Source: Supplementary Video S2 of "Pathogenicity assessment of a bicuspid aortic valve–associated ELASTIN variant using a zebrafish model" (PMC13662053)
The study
The authors delete the promoter regions of both zebrafish elastin genes, elna and elnb ("RNAless" CRISPR/Cas9 double knockout), examine the outflow tract, heart function and aortic valve, and use the line to test a human ELN variant found in a family with bicuspid aortic valve.

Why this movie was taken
It shows the aortic valve, which forms in the outflow tract next to the ventricle, in a living elna/b double knockout larva at 7 days post fertilisation; Video S1 is the wild-type counterpart. The larva was incubated in BODIPY-FL Ceramide (green, a fluorescent lipid dye) from the day before, anaesthetised, mounted in agarose and filmed by two-photon microscopy (25x water objective) while the heart beats. Single panel; no labels, clock or scale bar in the frames shown; frame interval not stated. Genotype is taken from the caption and file number.

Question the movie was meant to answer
What do the aortic valve leaflets look like, and how do they move during the cardiac cycle, in a larva without elna and elnb?

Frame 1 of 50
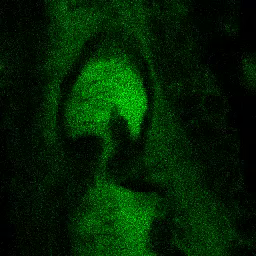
This is the exit of a beating larval zebrafish heart. The ventricle, probably the filled space at the bottom, ejects blood through the aortic valve into the bulbus arteriosus, the pear-shaped chamber above. Normally ventricular pressure parts the leaflets in systole; as it falls, blood pressing back from the bulbus fills the pockets behind them and closes the valve. The bulbus stretches and recoils, smoothing flow to the gills. Elastin gives its wall that recoil, and in earlier zebrafish work elnb also influenced cell fate in the bulbus. This larva lacks both elastin genes, so the movie asks whether leaflets still form, and still open and seal.

BODIPY ceramide appears concentrated in the blood, so wall and leaflets stand out as dark tissue. The bulbus is full. On one side a leaflet ends in a tapered tip projecting into it, with a blood-filled pocket between leaflet and wall; the opposing tissue looks blunter and broad, though this plane may miss its free edge. A thin, dimmer strand of signal runs between them to the ventricle, suggesting a narrow, partly open passage, although stained leaflet surfaces could contribute. The phase of the beat, and any thickening or leak, cannot be judged from one frame without the wild type.

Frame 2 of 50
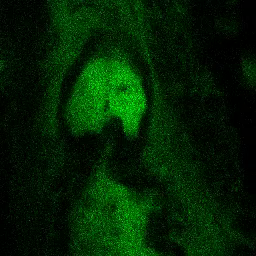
The valve appears to have closed across its downstream end. The two leaflets now meet where blood opened into the bulbus, and dark tissue runs unbroken beneath the bulbar blood. The strand of signal that linked bulbus and ventricle has faded, leaving a faint trace between the leaflet bases. Its loss supports the earlier reading that it was mainly blood in a partly open passage. The tapered leaflet has become shorter and blunter and leans toward its partner, while the pocket behind it stays filled.

That fits the end of ejection: pressure in the still-full bulbus probably exceeds ventricular pressure and pushes the leaflets together. So leaflets formed without elastin can move and meet in this plane, although a leak outside it would be missed, and tissue shifting through the plane could mimic part of the change. With the frame interval unknown, closing speed cannot be judged. Small dark spots in the bulbar blood are probably blood cells excluding the dye.

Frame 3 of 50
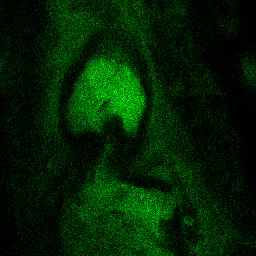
The ventricle is now filling while the outflow valve stays shut, so the heart has probably moved into diastole. Its blood space has spread sideways beneath the outflow tract by roughly a third, and the wall bordering it, a broad dark wedge before, has become a thin, sharply outlined band, as expected when relaxed muscle is stretched by incoming blood. Tissue moving through the plane could add to this. The dark mass jutting into the chamber is probably a muscular trabecula.

The leaflets still meet beneath the full bulbus, and the pocket beside the tapered leaflet remains filled. The faint strand from the ventricle is slightly clearer but stops below the meeting point, so it probably marks ventricular blood in the closed inlet rather than a leak.

The bulbus has narrowed by only about 4%. A normal bulbus is expected to recoil here and pass its stored blood on toward the gills; in the wild-type counterpart it narrows by about a fifth while its valve is shut. So this bulbus appears to give back little stored volume in diastole. That fits a wall without elastin, but one larva and one plane cannot prove the cause.

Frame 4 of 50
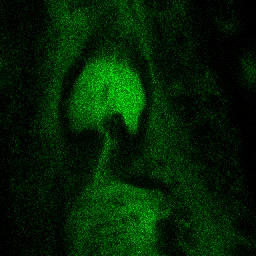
The valve appears to be starting to open again, probably as the ventricle begins its next contraction. The strand of blood signal that stopped short of the leaflets now runs on between them and reaches the bulbar blood beside the tapered leaflet, a narrow channel like the one in the first frame. Below it, the ventricular blood space has drawn in from both sides, and the dark muscle, probably a trabecula, crowds it more closely. Rising ventricular pressure would part the leaflets this way. The pocket behind the tapered leaflet has narrowed, as expected if that leaflet is being pushed toward the wall.

The bulbus has not visibly widened, so little blood has probably entered yet. Backward leakage could also fill this channel, but the shrinking ventricle makes ejection more likely; flow direction itself is not visible. Without elastin, then, these leaflets can still separate after meeting, though how widely remains to be seen.

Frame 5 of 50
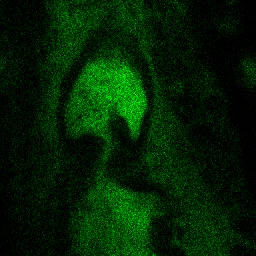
The ventricle is probably ejecting now, with the valve further open. Its blood space has narrowed again and the wall beneath the outflow tract has thickened back into a dark wedge, both expected of contracting muscle. The tapered leaflet has swung off its partner and lengthened into a tip that points downstream, so the passage now flares into the bulbus instead of ending in a pinched slit. The bulbus has broadened by nearly a tenth, which favours forward flow over a leak. Yet the wild-type bulbus widens by over two fifths during ejection, so this wall yields little, or receives little blood.

The leaflet bases and the floor of the pocket have shifted toward the ventricle, probably pulled by its shortening. The pocket is deeper, so the narrowing noted before did not continue; this leaflet is not pressed flat to the wall. The blunt opposing tissue bends little, and the lower channel stays narrow and dim. In the wild type, two slim leaflets of similar size both swing aside around a short gap. This valve looks bulkier and less even, with a longer passage, though an oblique plane could exaggerate that.

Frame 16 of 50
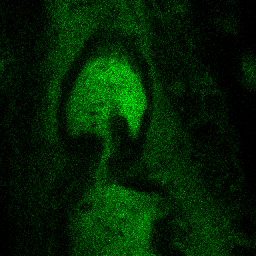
The valve has kept up the same cycle, with no visible change in how its leaflets open and meet. Here it is open again, probably in mid-ejection: the channel runs unbroken from ventricle to bulbus, and the ventricle has already drawn in nearly to its smallest width. Over the beats, the passage seals as the ventricle refills and reopens as it contracts, so closure without elastin is repeatable in this plane, though off-plane leaks remain possible.

Bulbar blood above the passage and the blunt leaflet looks dimmer and streaked with dark flecks, probably dye-excluding blood cells carried in from the ventricle. Line-by-line scanning of fast cells probably draws them into streaks, so the streaks report rapid movement, not its direction. The blood is more uniform when the valve is shut, which fits inflow during ejection.

Most motion is still in the tapered leaflet; its blunt partner barely bends. The bulbus again widens by only about a tenth or less with each ejection, far less than in the wild type. That may mean a stiff or already stretched wall, small ejected volumes, or an unfavourable plane.

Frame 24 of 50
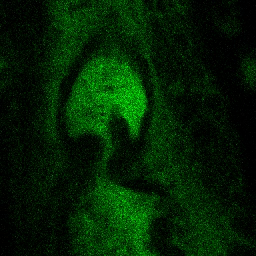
The valve is again open, now in mid to late ejection, and its leaflets look and move as before, so successive beats bring no visible change in the valve. Blood fills a continuous channel beside the tapered leaflet while the ventricle is at about its smallest and the bulbus at about its broadest. The leaflets then meet while the ventricle is still small, stay together as it refills and part with the next contraction.

In the current beat, dark flecks, probably blood cells, lie just above the opening passage and then also higher in the bulbus, which strengthens the case for forward flow, although individual cells cannot be followed. Some remain just after closure, so the earlier note tying uniform blood to a shut valve holds better for later in filling.

The pocket behind the tapered leaflet stays bright and nearly free of flecks, so fewer incoming cells probably enter it. It is not stagnant, though: it is squeezed as the leaflet opens and widens again during ejection. The passage remains narrow in this plane and the blunt leaflet still bends little; whether losing elastin causes this remains open.

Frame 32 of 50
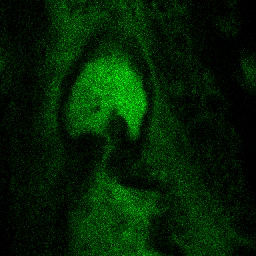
The valve is closing again, probably at the end of ejection, and its leaflets show no lasting change from earlier beats. The ventricle is still drawn in, but the channel has thinned to a faint strand at its downstream end, where the leaflets nearly touch. The tapered leaflet leans toward its partner. Falling ventricular pressure against a full bulbus would drive this, as before.

The blunt leaflet is not entirely passive, which refines the earlier notes. Its inner corner is rounded back while the valve is open and is now starting to reach toward the tapered leaflet. Its downstream face is still domed here, but lies flatter when the valve is fully shut in these beats, so both leaflets appear to contribute to the seal. Tissue shifting through the plane could explain part of this.

The bulbus keeps nearly the same width, and its blood is more uniform again, with only a few dark flecks near the passage, as expected when inflow is ending. Within any one beat closure is too fast to resolve at this sampling, so a modest slowing caused by elastin loss would be missed.

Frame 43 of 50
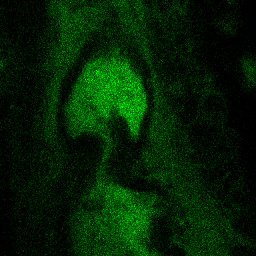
The valve is ejecting again, with no lasting change in leaflet shape, reach or motion over these further beats. The ventricle has drawn in, its blood space narrowed by the dark muscle on both sides, while a continuous channel of blood runs between the leaflets. The tapered leaflet points downstream and its pocket stays filled.

The blunt leaflet again supports the last note: its downstream face, flatter when the valve is shut, is now domed, and its inner corner is rounded back so that the passage flares over it into the bulbus. Blood dips slightly between this dome and the outer wall, perhaps a shallow pocket, much smaller than its partner's.

As the ventricle shrinks, the passage flares at its outlet but stays narrow and dim toward the ventricle. Bulky leaflet bases could limit the opening there, but so could an off-centre plane or dye-excluding blood cells, so a narrowing caused by elastin loss is not established.

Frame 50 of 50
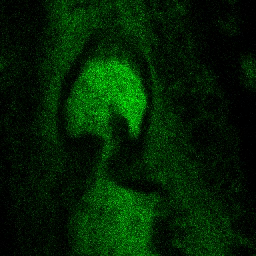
The valve has closed, let the ventricle refill and opened again, so the movie ends in mid-ejection with the leaflets working as they did at the start. Blood runs unbroken between them while the ventricle is nearly as drawn in as in the last note, and dimmer blood lies over the passage, as expected of incoming flow.

The passage looks wider here than in the last note although the ventricle is nearly the same width. The narrowness noted then may therefore depend on how far ejection has run: falling flow could let the leaflets drift together, or contracting muscle could squeeze their bases, though a shifting plane could do the same. The blunt leaflet's downstream face is domed much as before.

Without either elastin gene, two leaflets still form, part and meet repeatedly, with no obvious leak in this plane. Two is also the normal number in zebrafish (PMC11998914), and other matrix may be enough to support them at this young stage. The wild-type larva differs more in form and in the bulbus: its leaflets are slimmer and more alike, and its bulbus swells and recoils several times more. One larva of each genotype in one plane cannot settle the cause.

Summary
The larval ventricle ejects blood through two leaflets into the bulbus arteriosus, and the leaflets then stop it returning. Dyed blood outlines them as darker tissue. The valve is open in frame 1, closed in frame 2 and still closed in frame 3 as the ventricle refills. It begins to part in frame 4 and opens further in frame 5 as the ventricle contracts. Ventricular pressure probably parts the leaflets, and bulbar back-pressure closes them.

The heart completes about 13 regular cycles in 50 frames, one every 3.8 frames, with no obvious missed beat. True rate remains unknown because the frame interval is not given. The valve is open in mid-ejection in frame 16, open with the ventricle at its smallest in frames 24 and 43, nearly closed in frame 32 and in mid-ejection in frame 50. Set in order across beats, it is open for a little over two fifths of each cycle, close to the wild-type fraction, and shuts within about a tenth. Leaflet shape and motion show no lasting change. The bulbus stays full throughout, widening by only about 8% per beat.

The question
The movie answers partly. Without elna and elnb, the larva still has two leaflets in this plane, the normal zebrafish number (PMC11998914): one long, tapered and mobile with a deep blood-filled pocket, the other broad, blunt and less mobile. They part in systole (frames 1, 5, 16, 24, 43, 50), meet in diastole (frames 2, 3) and approach each other at closure (frame 32). No obvious leak appears, but one plane cannot exclude it or count all leaflets. In the wild-type counterpart, two slim leaflets of similar size swing aside together around a short gap. The knockout leaflets look bulkier and more unequal, and the passage longer. Relative to the distended bulbus, the gap is not clearly narrower than in wild type, so obstruction is not shown. One larva of each genotype, unmatched planes and no scale bar mean none of this can yet be called a defect. Each frame probably takes a sizeable part of a beat to scan, so ventricle and bulbus are not seen at quite the same instant. Genotype rests on the caption.

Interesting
First, the bulbus barely swells and recoils: its lumen changes about 8% in width, against about 44% in the wild-type larva. A wall without elastin may be stiff or already stretched. In earlier work, loss of elnb also left misplaced heart muscle in the bulbus (PMC4735684), which could alter its wall. Small ejected volumes or an off-centre plane could contribute too. I am confident of the difference between these two movies, but not of its cause. Measuring bulbar diameter, stroke volume and pressure in several larvae would separate these.

Second, the leaflets are unequal: the tapered one swings, while its partner mainly changes shape, its face domed and its inner corner rounded back when open (frame 43), then flatter and reaching inward when shut (frames 30, 33). The wild-type leaflets look far more alike. This could reflect faulty or uneven maturation, or an oblique plane. Volumetric, beat-synchronised imaging of both genotypes would test it.

Third, blood in the pocket behind the tapered leaflet stays bright and nearly free of dark flecks while flecked blood enters beside it (frames 16, 24). Few incoming cells may reach that leaflet face, exposing it to lower shear. The pocket is not stagnant, since it is squeezed at opening and widens again during ejection. I am moderately sure of the pattern; tracking labelled red cells at high speed would test it.

